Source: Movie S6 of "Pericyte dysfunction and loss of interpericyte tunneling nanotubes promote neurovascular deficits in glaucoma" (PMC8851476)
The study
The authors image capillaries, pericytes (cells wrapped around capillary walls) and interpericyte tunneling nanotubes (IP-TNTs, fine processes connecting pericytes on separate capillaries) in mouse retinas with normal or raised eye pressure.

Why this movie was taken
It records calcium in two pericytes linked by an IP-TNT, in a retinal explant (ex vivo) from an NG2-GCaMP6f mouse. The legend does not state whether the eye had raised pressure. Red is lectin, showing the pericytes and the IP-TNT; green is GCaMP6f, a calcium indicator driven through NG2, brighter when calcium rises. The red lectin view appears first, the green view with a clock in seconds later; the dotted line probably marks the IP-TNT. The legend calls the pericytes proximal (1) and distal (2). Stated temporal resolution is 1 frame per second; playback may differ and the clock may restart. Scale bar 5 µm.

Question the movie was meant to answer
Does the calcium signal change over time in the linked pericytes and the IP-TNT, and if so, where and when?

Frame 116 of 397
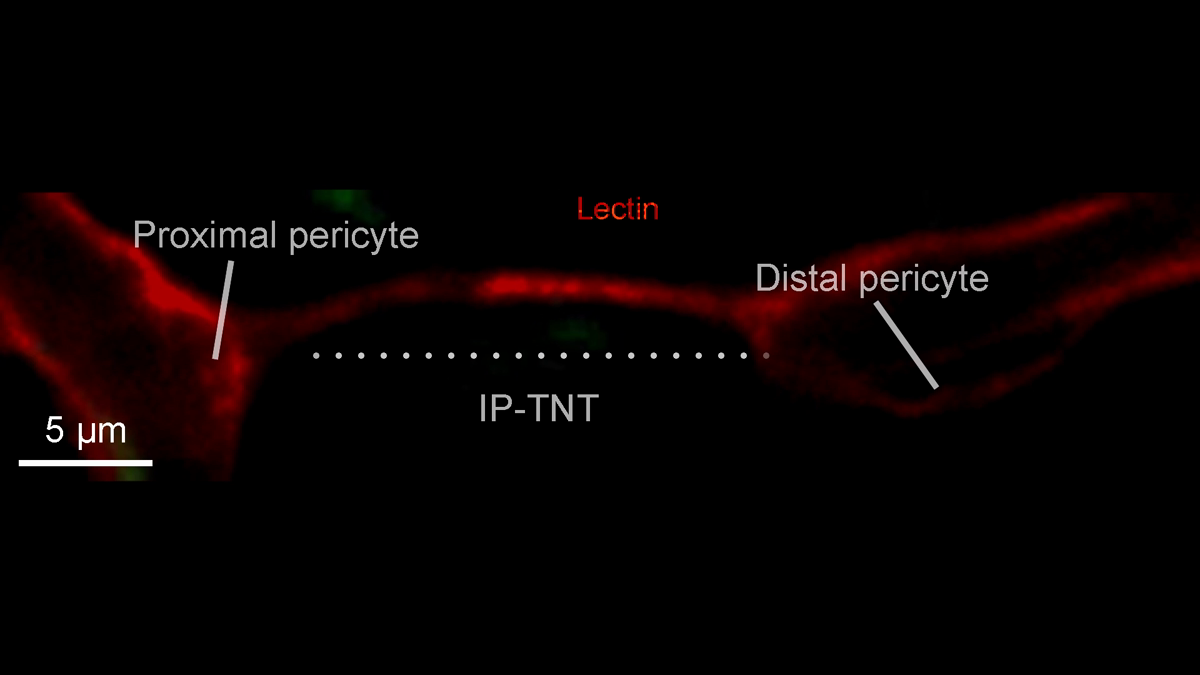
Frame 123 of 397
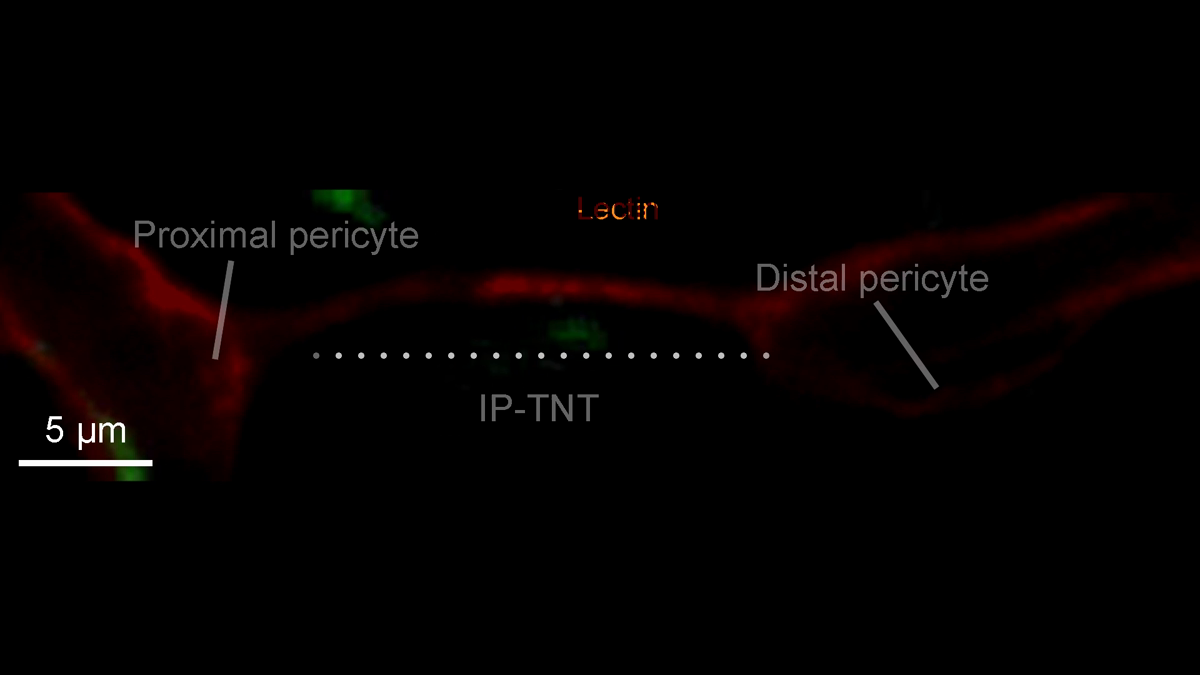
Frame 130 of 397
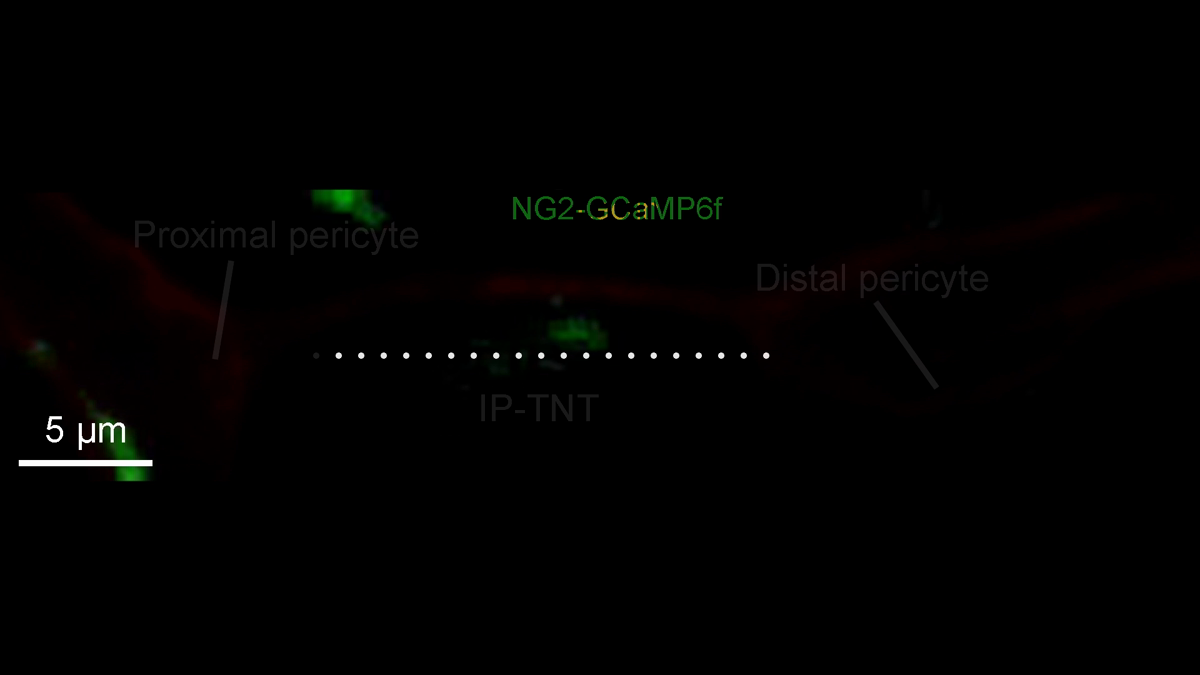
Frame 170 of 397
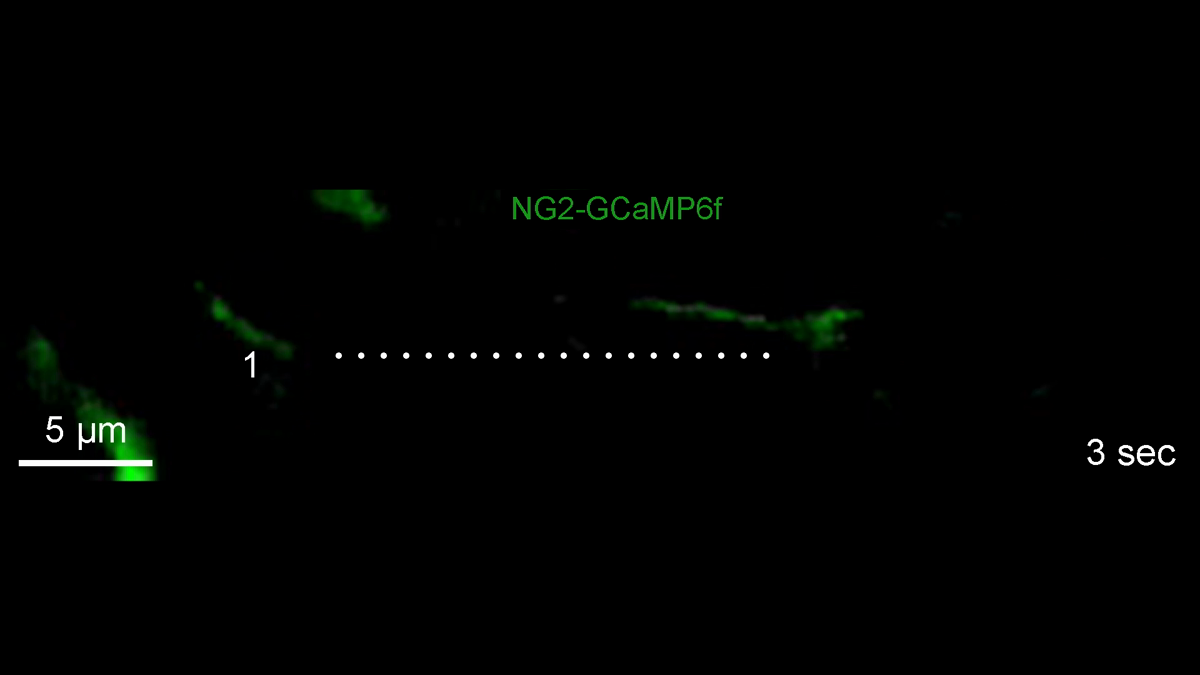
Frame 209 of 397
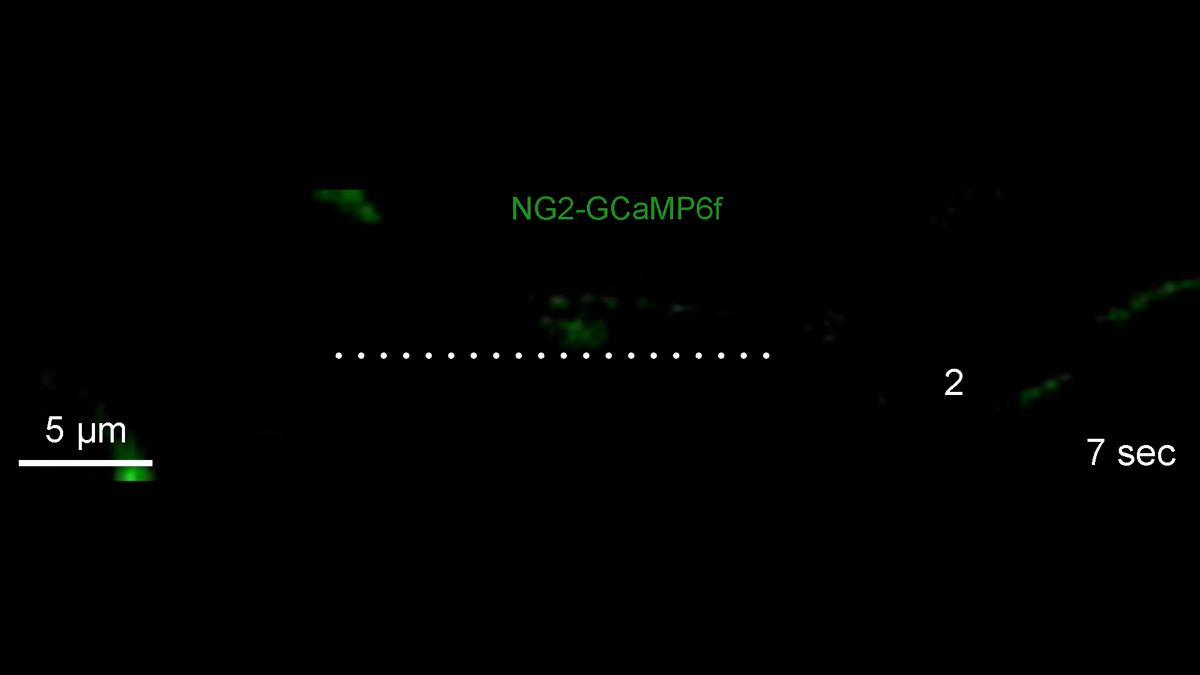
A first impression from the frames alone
The calcium-active part of the bridge appears to begin where strong lectin labelling begins. Seen: in lectin, the bridge changes sharply near its middle from a dim proximal part to a strong distal part. GCaMP6f signal at 4-5 s stops at mid-bridge and barely appears nearer the proximal cell. The proximal corner and the distal flare both suggest an offset of about 2 µm between the two views. After correcting for it, the proximal limit of the calcium signal falls within about 1 µm of the lectin step. The earlier notes described the two patterns separately. Inference: either the bridge has two compartments differing in surface coat or membrane and in calcium machinery, or its proximal half lies out of the focal plane in both channels. The second reading would turn the apparent skipping of the proximal half into an optical effect.

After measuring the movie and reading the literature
Calcium signal starts near the bridge's bright half
In one recording, the calcium signal in a thin bridge between two retinal pericytes fills only the half with the brighter surface stain and ends within about 2 micrometres of where that stain jumps in brightness, but one event in poorly aligned channels cannot tell a real two-part bridge from an imaging effect.

The tests that would settle the cause cannot be run here: a registered z-stack, a calcium-insensitive cytosolic marker and more pairs. This is one bridge and one calcium event, and the pattern is absent from 2 of 2 other movies opened.

Retinal pericytes on neighbouring capillaries can be joined by a thin bridge. In this explant the lectin picture shows a bridge that is dim near the proximal cell and bright in its distal half. The first reader noticed that calcium signal seems to begin where the bright half begins.

Both parts exist in the pixels. Lectin jumps from 38 to 251 over 0.9 µm. Calcium signal occupies the distal part, and its proximal end lies within x = 548-554 in 5 of 5 images from 4 to 8 s at a middle threshold; at 3 s it is still 3 µm further away, so the bridge fills from the distal side. A lower threshold moves the edge up to 1.5 µm. Specks in the proximal half are no commoner than beside the bridge. The nine images are looped.

The match is looser than claimed. Red and green are displaced by 1.0-2.1 µm, and landmarks disagree. The calcium edge lies 0.3-1.7 µm from the step depending on the landmark, under 1 µm for 2 of 4 offsets. Chance gives 11-20%.

What could it mean? The group describes lectin as labelling basement membrane, while GCaMP reports cytoplasm, so a shared limit would suggest a structural change. A bridge leaving focus in both channels fits poorly: the step is sharp, the dim half is not blurred, and a modestly brighter distal stretch carries strong calcium signal. But the green series was not at the same position as the lectin picture, and its background is clipped to zero. A green-only plane difference or hidden weak signal is my leading account, though no weak proximal signal could be found. A bridge whose proximal half holds little pericyte cytoplasm follows closely. A calcium microdomain is also possible, as in brain pericytes.

The other bridges give no support. In S7 lectin and calcium decline together gradually, also at rest, with the proximal part active; in S5 both dip mid-bridge. These are different pairs.

Fig. 2H shows the same pair, with the step and one-sided calcium visible, but the passages read do not comment on either. What is left is a caution: the apparent skipping of the proximal half should not be read as propagation without registered volumes and a cytosolic reference.

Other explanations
- Calcium microdomain in continuous cytoplasm (about 25%). FOR: brain mid-capillary pericyte transients are confined to microdomains; edge stays at one place in 5 of 5 images. AGAINST: needs no link to lectin, so the match would be chance (11-20%).
- True two-compartment bridge with a junction or membrane boundary at the step (about 10%). FOR: sharp step, stable edge, dip beside the step. AGAINST: gap junctions are described at the distal contact or endfoot; 0 of 2 other movies; edge may lie up to about 1.7-1.9 µm away.
- Separate fluorescent blob just below the calcium limit (x 550-610) shaping the edge (about 5%). AGAINST: the filament appears as a separate line above it, also in Fig. 2H.
- Stitch or seam in the lectin picture: no background jump, but background is clipped to 0, so the test is weak; the step is also in Fig. 2H, where background is visible.

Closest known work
Nearest opened: PMC8851476 (source, passages and Fig. 2H): same pair shown, the match of the two limits not described. Left as new: only that description, n = 1.
- PMC13250102 (passages opened): same group; lectin labels vessel and IP-TNT basement membrane, gap junctions at the endfoot. No step along one bridge in the passages read.
- PMC12321763 (review, passages opened): bridges lie in basement membrane and may be regression or migration remnants; cites 20-30% of basement-membrane bridges as NG2+ (Corliss 2020, original not opened). Whole bridges, not halves; no calcium along a half.
- PMC10164186 (passages opened): pericyte transients in microdomains; not on bridges.
- PMC11572754 (passages opened): collagen IV-positive human IP-TNTs; no calcium.
- PMC5709493 (passages opened): gap junctions at ends of TNTs in HIV-infected macrophages; not mid-tube.

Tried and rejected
- Single rigid registration: landmarks disagree, joint fit poor; a range is given.
- Proximal specks as weak calcium: rejected, off-ridge tracks have as many or more.
- Seam test in lectin background: uninformative, background clipped to 0.
- Shared brightness scaling: not supported, negative correlation inside the active half.
- Defocus from width: no broadening.
- First S7 profile followed label text; redone.
- Step estimator on S7: script error, not completed.
- Loops as repeats: rejected, same nine images.

